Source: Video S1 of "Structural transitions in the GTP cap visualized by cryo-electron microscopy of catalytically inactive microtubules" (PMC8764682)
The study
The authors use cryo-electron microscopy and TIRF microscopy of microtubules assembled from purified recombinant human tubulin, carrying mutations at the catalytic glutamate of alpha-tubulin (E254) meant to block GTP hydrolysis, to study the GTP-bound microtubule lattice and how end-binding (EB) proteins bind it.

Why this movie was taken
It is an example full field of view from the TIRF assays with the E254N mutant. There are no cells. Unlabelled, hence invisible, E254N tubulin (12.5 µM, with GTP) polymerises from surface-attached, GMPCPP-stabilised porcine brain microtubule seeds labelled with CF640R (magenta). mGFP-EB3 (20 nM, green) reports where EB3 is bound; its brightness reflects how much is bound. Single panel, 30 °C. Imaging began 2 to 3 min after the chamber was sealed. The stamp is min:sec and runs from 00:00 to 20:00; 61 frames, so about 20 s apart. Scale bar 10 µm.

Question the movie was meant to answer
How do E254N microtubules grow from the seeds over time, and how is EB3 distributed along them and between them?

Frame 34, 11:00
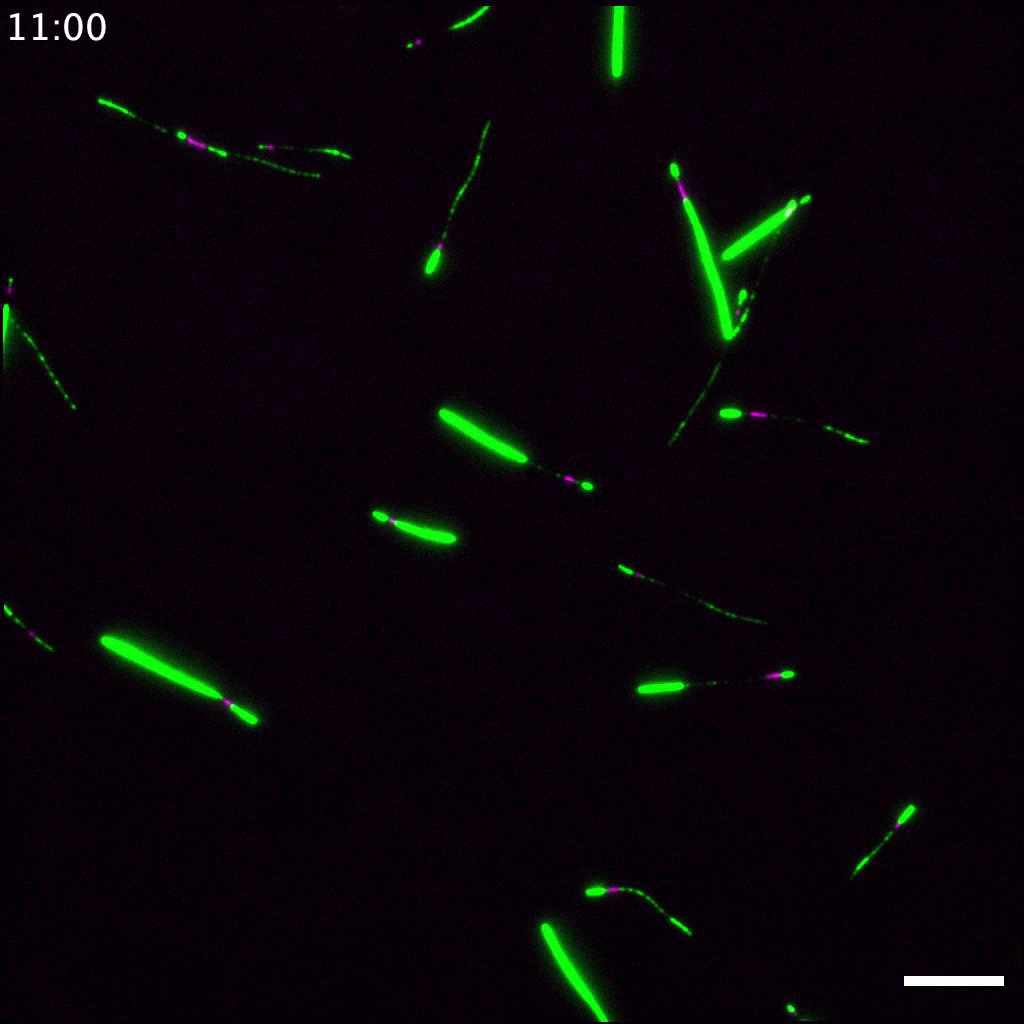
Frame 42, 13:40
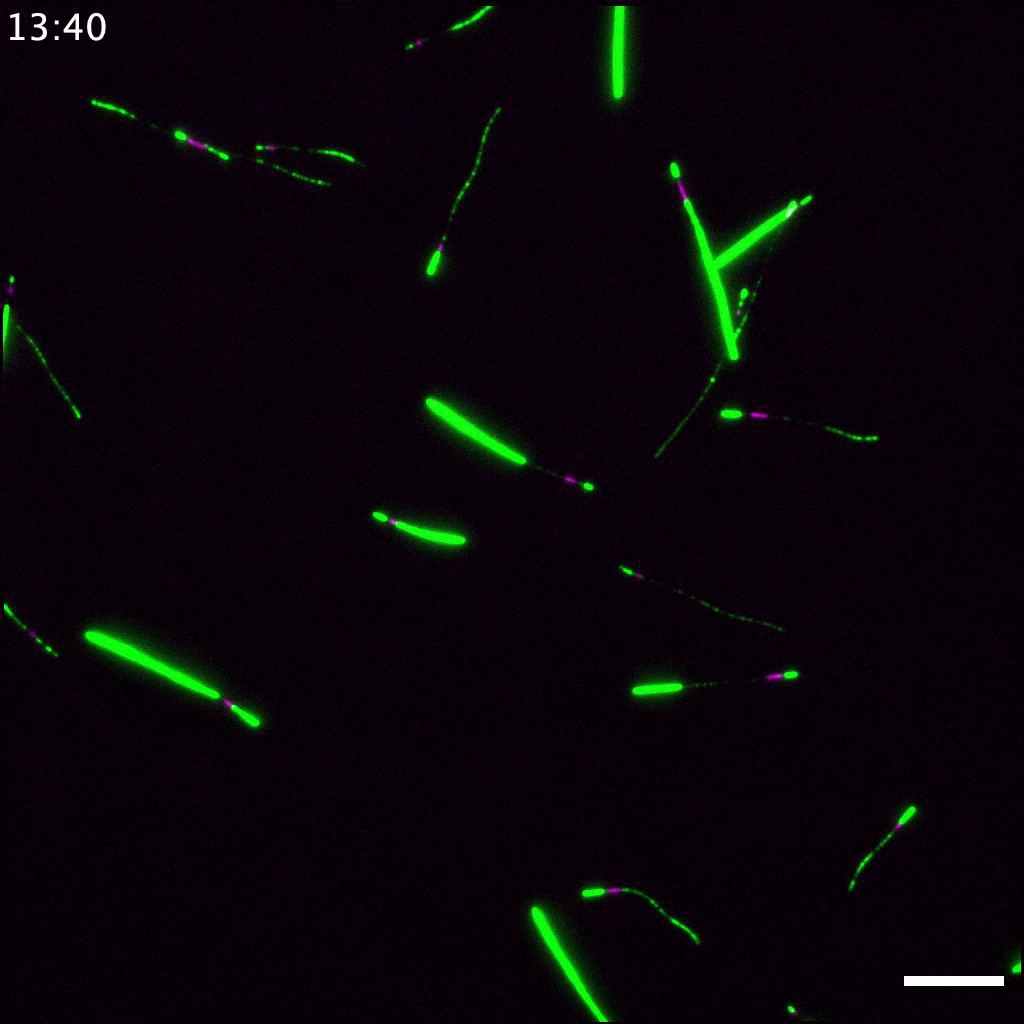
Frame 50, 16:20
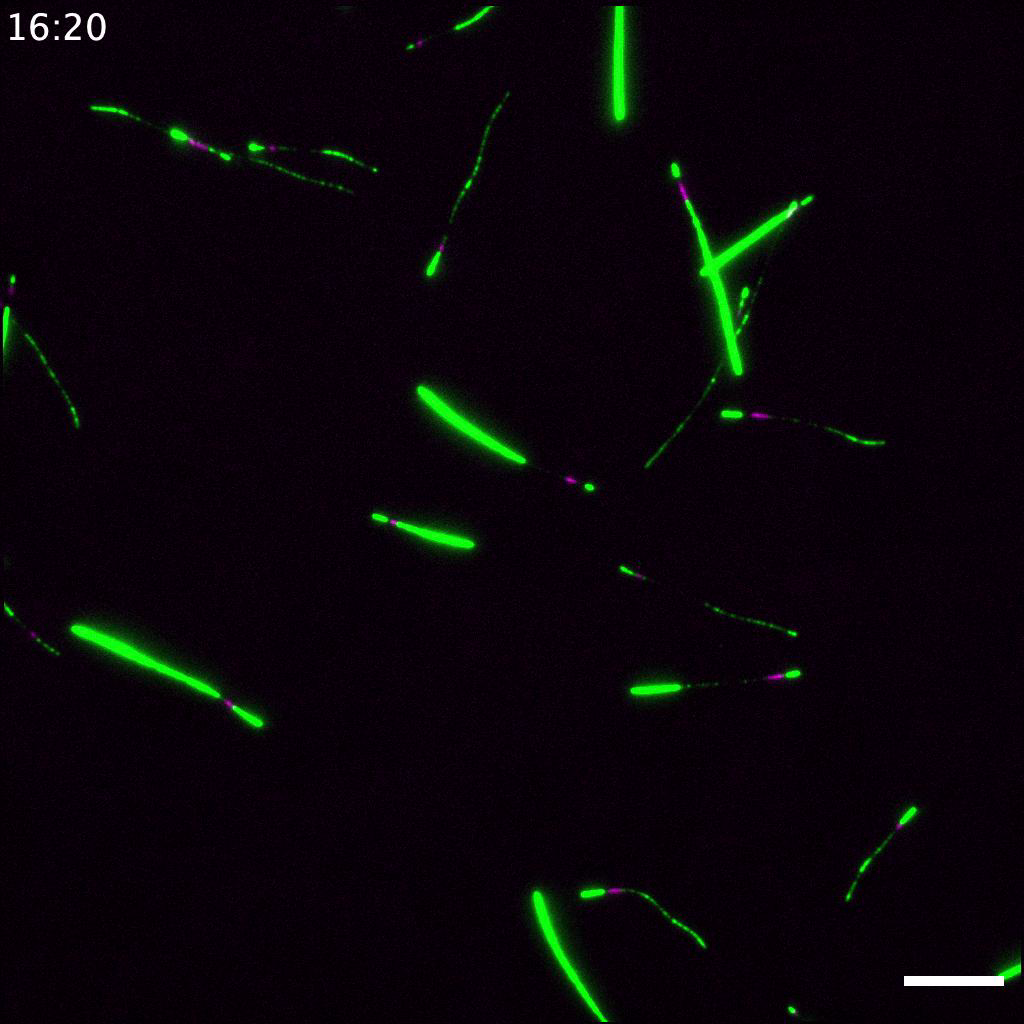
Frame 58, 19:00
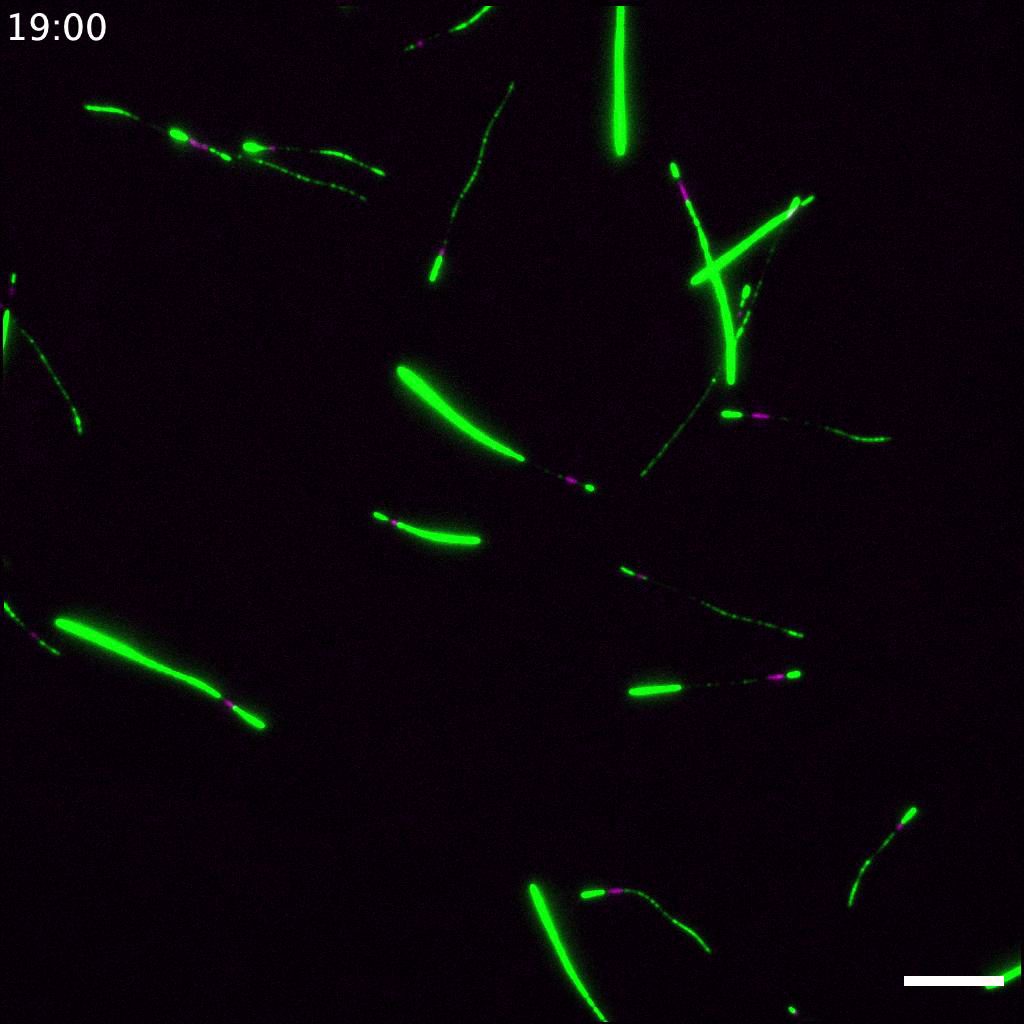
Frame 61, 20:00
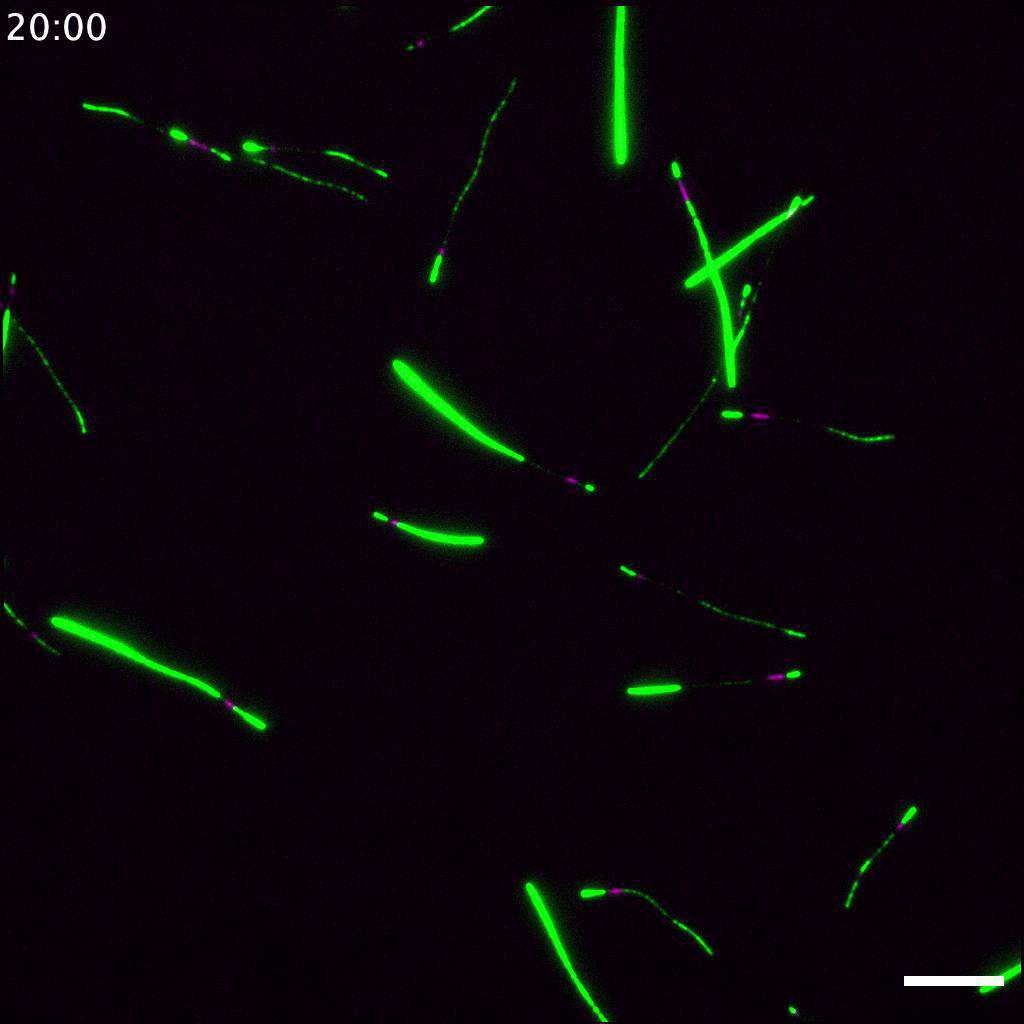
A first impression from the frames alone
Tips switch in both directions and leave dense-sparse-dense stretches in series along one polymer. Seen: the lower-right tip goes from denser to sparse lattice and back to denser; the upper-left tip does the same later. Earlier stretches remain behind as a record. Inference: the tip has at least two metastable assembly modes with rare stochastic switching, and the lattice stores its history. A single fixed nucleotide state with one structure does not predict this. Neither does a permanent architecture chosen at the seed.

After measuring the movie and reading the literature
Growing microtubule tips switch binding state and back
In 2 of 7 suitable microtubule arms that cannot burn GTP, the growing tip stopped laying down lattice that binds much EB3, laid a short stretch that binds little, then returned to the first kind, although the source paper says the first of these switches was not observed.

Limits first. The tubulin is invisible, so whether each filament is one continuous polymer, what its lattice structure is, and which end is which were not tested. Two events give no switching rates, and the other two movies gave no clean repeat (0 of 2).

E254N tubulin keeps its GTP, so all of the lattice should be chemically alike. The paper reports that it is nonetheless patchy for EB3 and that a weakly binding tip can turn strongly binding, but says the opposite turn at the growing end 'was not observed'. Its own Video S1 seems to contain a version of that turn. Seven thin arms laid dense lattice; in two of them the tip then laid sparse lattice and went back. The other five did not, nor did six uncrossed bright microtubules.

The lower-right filament lays about 1 µm of sparse lattice in frames 28-35 between dense stretches. The right-hand filament of the second seed, upper left, lays 2 µm in frames 38-48. Dense and sparse levels differ 2.3- to 3.5-fold, against variation of about 25% inside dense stretches. Sparse lattice is low from the first frames after the tip passes, and its boundary with the first dense stretch moves by no more than 3 px over the last 20 frames. That argues against later conversion, bleaching and EB3 depletion. A lifted filament would not keep a dim patch fixed on the polymer with a bright tip beyond it. A suspected jump that might have meant annealing proved to depend on the detection threshold.

So the first reader's observation holds. The interpretation holds in part: a state fixed at the seed cannot explain these two arms, and their lattice keeps its history. Rare random switching is untested. There are more than two levels: these dense stretches lie well below the whole bright microtubules. If the authors' 'strong' state means only the latter, the conflict with their sentence softens.

In both filaments a slow spell comes before the exit at every threshold tried. Faster growth on sparse lattice is clear in one filament at most and not secure in the other, and the brightest microtubules also grow fast. A protofilament or seam change at a perturbed tip is a possible cause, since such changes occur within single microtubules, but so is the paper's twist or compaction change.

The nearest paper is the source itself; the passages read of the 2025 follow-up repeat the segmentation only, and its kymographs were not seen. What is left as new is the exit and return at the tip, two cases. Kymographs of all fields with sparsely labelled tubulin would settle it.

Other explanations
1. Cause: change of protofilament number, seam or helix start at a perturbed tip. For: slow spell before exit, fixed boundary; such changes occur in brain tubulin (PMC9788831), and protofilament number affects growth speed (PMC8713758). Against: no structure here, and the source's cryo-EM of E254N did not find a prominent 13-protofilament 4-start class. About 0.4.
2. Cause: twist or compaction change in one architecture, the paper's view. For: two cryo-EM states. Against: nothing decisive; the paper reports fixed as well as moving boundaries. About 0.4.
3. Annealing of a fragment. Against: the second dense stretch starts as a dot and lengthens at about 6 nm/s. The apparent jump in F (px 91 to 102) comes from the detection threshold; at threshold 60 its largest 2-frame step is 6 px and A's is 7, within the 5-12 px maxima of the other arms. About 0.05.
4. Overlap or second filament. Against: one line, 2.3-3.5-fold contrast, no crossing at the site. About 0.05.
5. Sparse part lifted out of the TIRF field. Against: fixed on the polymer while the tip beyond is bright. About 0.05.
6. Later conversion of dense lattice. Against: low from the first frames; very fast conversion within about one frame is not excluded. About 0.05.

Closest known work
PMC8764682 (source, opened): nearest. Same segments and dim-to-bright tip switch. Left as new: an exit from dense to sparse at the tip, with return, in 2 of 7 arms.
PMC11893814 (opened, passages): repeats that E254N lattice is segmented and that 5-10% E254Q removes it; no mention of reverse tip switching. Its E254N kymographs were not seen and might contain one.
PMC7018511 (opened, passages): no hit for E254N or segments.
PMC8713758 (opened, passages): protofilament number affects growth speed; drug-induced mismatch; different system.
PMC9788831 (opened, passages): seam number and place change along single microtubules; no EB or time course.
PMC6742484, PMC10883673 (abstracts only): EB1 prefers open tip structures.

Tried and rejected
'Sparse lattice grows faster' as a finding: dropped to a hint. In A the sparse phase is 9.9±0.9 nm/s against 5.8 before and 6.1 after, but 7.9±1.2 at the highest threshold; in F 7.7±1.8 (6.9±2.0 to 8.7±0.8) against 5.4 and 6.0, which is not secure at three of four thresholds. Errors are fit errors on smoothed tracks, so too small. E, I and D are slower once dense (12.8 to 4.5, 13.9 to 6.1, 8.9 to 5.4 nm/s), but many tips slow with time, and whole bright microtubules grow at about 10-20 nm/s in most windows, so dense does not mean slow. The all-filament correlation failed as a script and was not rerun. Automatic dip finder: flagged faint zones near seeds, so dense-exit scoring was used instead. J's large ratio and the DIAG traces: crossings. S2 left: not a clean repeat. Exponential switching: not testable with two events.

